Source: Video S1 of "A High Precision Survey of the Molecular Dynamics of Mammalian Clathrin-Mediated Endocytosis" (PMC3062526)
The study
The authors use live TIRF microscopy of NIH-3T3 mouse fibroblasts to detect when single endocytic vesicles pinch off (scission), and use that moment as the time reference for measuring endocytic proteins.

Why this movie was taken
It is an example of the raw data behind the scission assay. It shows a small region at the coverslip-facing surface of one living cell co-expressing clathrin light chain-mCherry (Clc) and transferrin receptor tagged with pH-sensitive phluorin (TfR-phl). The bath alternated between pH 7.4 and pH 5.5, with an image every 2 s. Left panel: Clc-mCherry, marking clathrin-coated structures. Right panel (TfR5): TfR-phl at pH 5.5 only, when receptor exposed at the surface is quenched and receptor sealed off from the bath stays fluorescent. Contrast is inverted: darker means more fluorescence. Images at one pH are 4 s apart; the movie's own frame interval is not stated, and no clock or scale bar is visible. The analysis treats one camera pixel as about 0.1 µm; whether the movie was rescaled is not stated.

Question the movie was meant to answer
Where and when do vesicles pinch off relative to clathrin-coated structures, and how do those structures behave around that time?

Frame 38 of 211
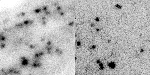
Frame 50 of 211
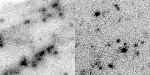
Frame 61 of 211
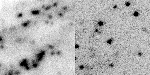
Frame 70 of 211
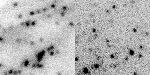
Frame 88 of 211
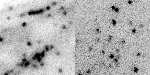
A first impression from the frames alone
A dim sealed-receptor spot appears in nearly the same small neighbourhood for most of the movie. Seen: a small, modest TfR5 spot lies in about the same place in most sampled sheets from frame 31 to 211. It shifts slightly around 181-187 and usually has no clathrin directly on it. The notes follow other, brighter clathrin-free spots for limited spans but do not report this long recurrence. Known: endocytic compartments usually acidify within minutes, which would quench TfR-phl. Inference: if this is one object at 4 s per image, a near-neutral receptor compartment stays within TIRF depth for about 12 minutes. It could be a docked recycling compartment, a tethered vesicle that fails to acidify, or a pocket the acid bath does not reach. Several different carriers visiting one docking site would also fit. The sheets skip images, so continuity is not proven.

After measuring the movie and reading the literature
One sealed receptor spot persists about twelve minutes
In one mouse fibroblast, a dim spot of transferrin receptor signal shielded from the acid bath and without detectable clathrin can be followed in every image for 12 minutes without fading while it creeps within less than a micrometre, whereas none of 121 bright newly appearing spots could be followed for even 3 minutes.

The compartment cannot be identified from this movie: no organelle marker, pH test, untransfected cell or pH 7.4 image is available. What can be settled is whether the first reader's recurring spot is real and continuous. It is real, and very likely one object (about 0.85).

The spot appears at frames 25-26 and is followed to the last frame, 186 images. A detection lies within 5 pixels of its path in 186/186, with a second candidate in three. The same path laid elsewhere is occupied in 3% of frames, at most 47% of them. At 4 s per frame, from matching frame 31 to the 124 s panel of Fig 1C, this is 12.3 minutes. Three passages by bright vesicles weaken strict identity; the spot is 16-17% dimmer after two of them.

It is diffraction-sized, shows no brightness trend, and carries no clathrin, while the same measurement finds strong clathrin at 69 bright new spots. It was absent earlier and wanders about 8 by 6 pixels, so it is not dirt on the glass. Its late 6-pixel move is not whole-cell drift, since the spot at (40,65) stays put, although another neighbour shifts about 3 pixels the same way.

Newly appearing bright spots behave differently: of 121, the median could be followed for 3 frames, 2 for 15 or more, and none for 40. The paper's averages likewise decay towards baseline within about 80 s. Three other clathrin-free spots in this field last about 3 minutes; no other is shown to last 12.

The likeliest reading is an endosome loosely held in the cortex, as known for transferrin endosomes. That is inference. 'Near-neutral' goes beyond the data, because pHluorin keeps some fluorescence in a mildly acidic, receptor-rich endosome. An autofluorescent or lysosomal granule remains possible. Origin from the bright coat-hosted event at frames 23-24 is suggestive, but the signal dips and rises again and no other onset behaves so.

No passage I read in the paper discusses such objects, and its screening would remove them. Fig 1C shows a spot at this place, unmarked, and Fig 1E has unremarked faint streaks. A cross in Fig 1D that I first linked to this spot better fits another event at frame 145. The use of this result is modest: in one cell, acid-resistant did not always mean newly internalised.

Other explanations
1. Vesicle from one scission event that stays unacidified, about 0.08. For: a bright coat-hosted spot at 23-24 precedes this spot by two frames, about 0.8 um away, with a weak detection between. Against: brightness goes 167, about 30, then 110-164 (frames 24-27), needing a depth change; 0 of 121 bright onsets tracked for 40 frames or more, 2 of 121 for 15 or more (median 3, max 27 frames). I tried to measure how often such a coincidence arises, but the filter missed the frame-23 event itself, so that test does not count.
2. Autofluorescent granule, or lysosome with degraded, pH-insensitive tag, about 0.17. For: steady, unbleached, slow. Against: only weak evidence, no excess in the red panel. Not excluded.
3. Surface pocket or constricted invagination the acid does not reach, about 0.06. Against: no clathrin, diffraction-sized, appears de novo, wanders 0.8 um. Not tested without pH 7.4 images.
4. Two or more carriers in succession, about 0.09. For: three passages by bright vesicles, brightness 16-17% lower after two of them. Against: no empty frame in 186, near-continuous position.
5. Glass-fixed or camera speck, under 0.01: absent before frame 25, moves 6 px.

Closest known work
Nearest: PMC2533098 (opened at passages), myosin-Vb as dynamic tether of peripheral transferrin endosomes in HeLa. Same: peripheral Tf compartments held with little motion. Left as new: only a 12-min acid-resistant TfR-phl record of one object in a 3T3 cell, without a marker.
PMC4571095 (opened): Rab11/exocyst/SNAP23-25 tether and fuse TfR vesicles, which accumulate under the membrane when blocked. Differs: perturbation, no acid-resistance assay.
PMC10400899 (opened): pulsed-pH review; not-yet-acidified vesicles stay visible, recycling endosomes called acidic and invisible with SEP. Differs: no long-lived visible spot in the passages read.
PMC6773865 (opened): same assay; 'some moving vesicles at pH 5.5' in dynamin mutants. No long-lived spot in passages read.
PMC5943408 (opened): acid-resistant vesicles of a clathrin-independent route, cargo not TfR.
PMC10510587 (opened): pH-neutral endocytic vesicles in HeLa-derived cells inferred from steady ecliptic pHluorin; virus cargo.
PMC4117485 (opened): alkaline vesicle pool at synapses. PMC7930027 (opened): SEP in docked secretory vesicles too dim to see.

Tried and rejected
First tracker (wide-window centroid) stopped at 110 and 180; the crops showed the spot there, so a global path was used. Duplicate frames: smallest frame difference 23 grey levels, none repeated. Drift: at most 0.3 px per step. Shared jitter with four other long spots: near 0 except r=0.43 in y with the (38,7) spot. Registration offset (0,1) px. Brightness trend: none. One script section crashed on an empty selection and was rewritten. The coincidence test for the frame-23 event was invalid because its filter missed that event. My earlier wording that eight long tracks form a similar group was too wide: only 3 others are clathrin-free and away from the edge row. Five searches for long-lived acid-resistant TfR spots gave no direct match.

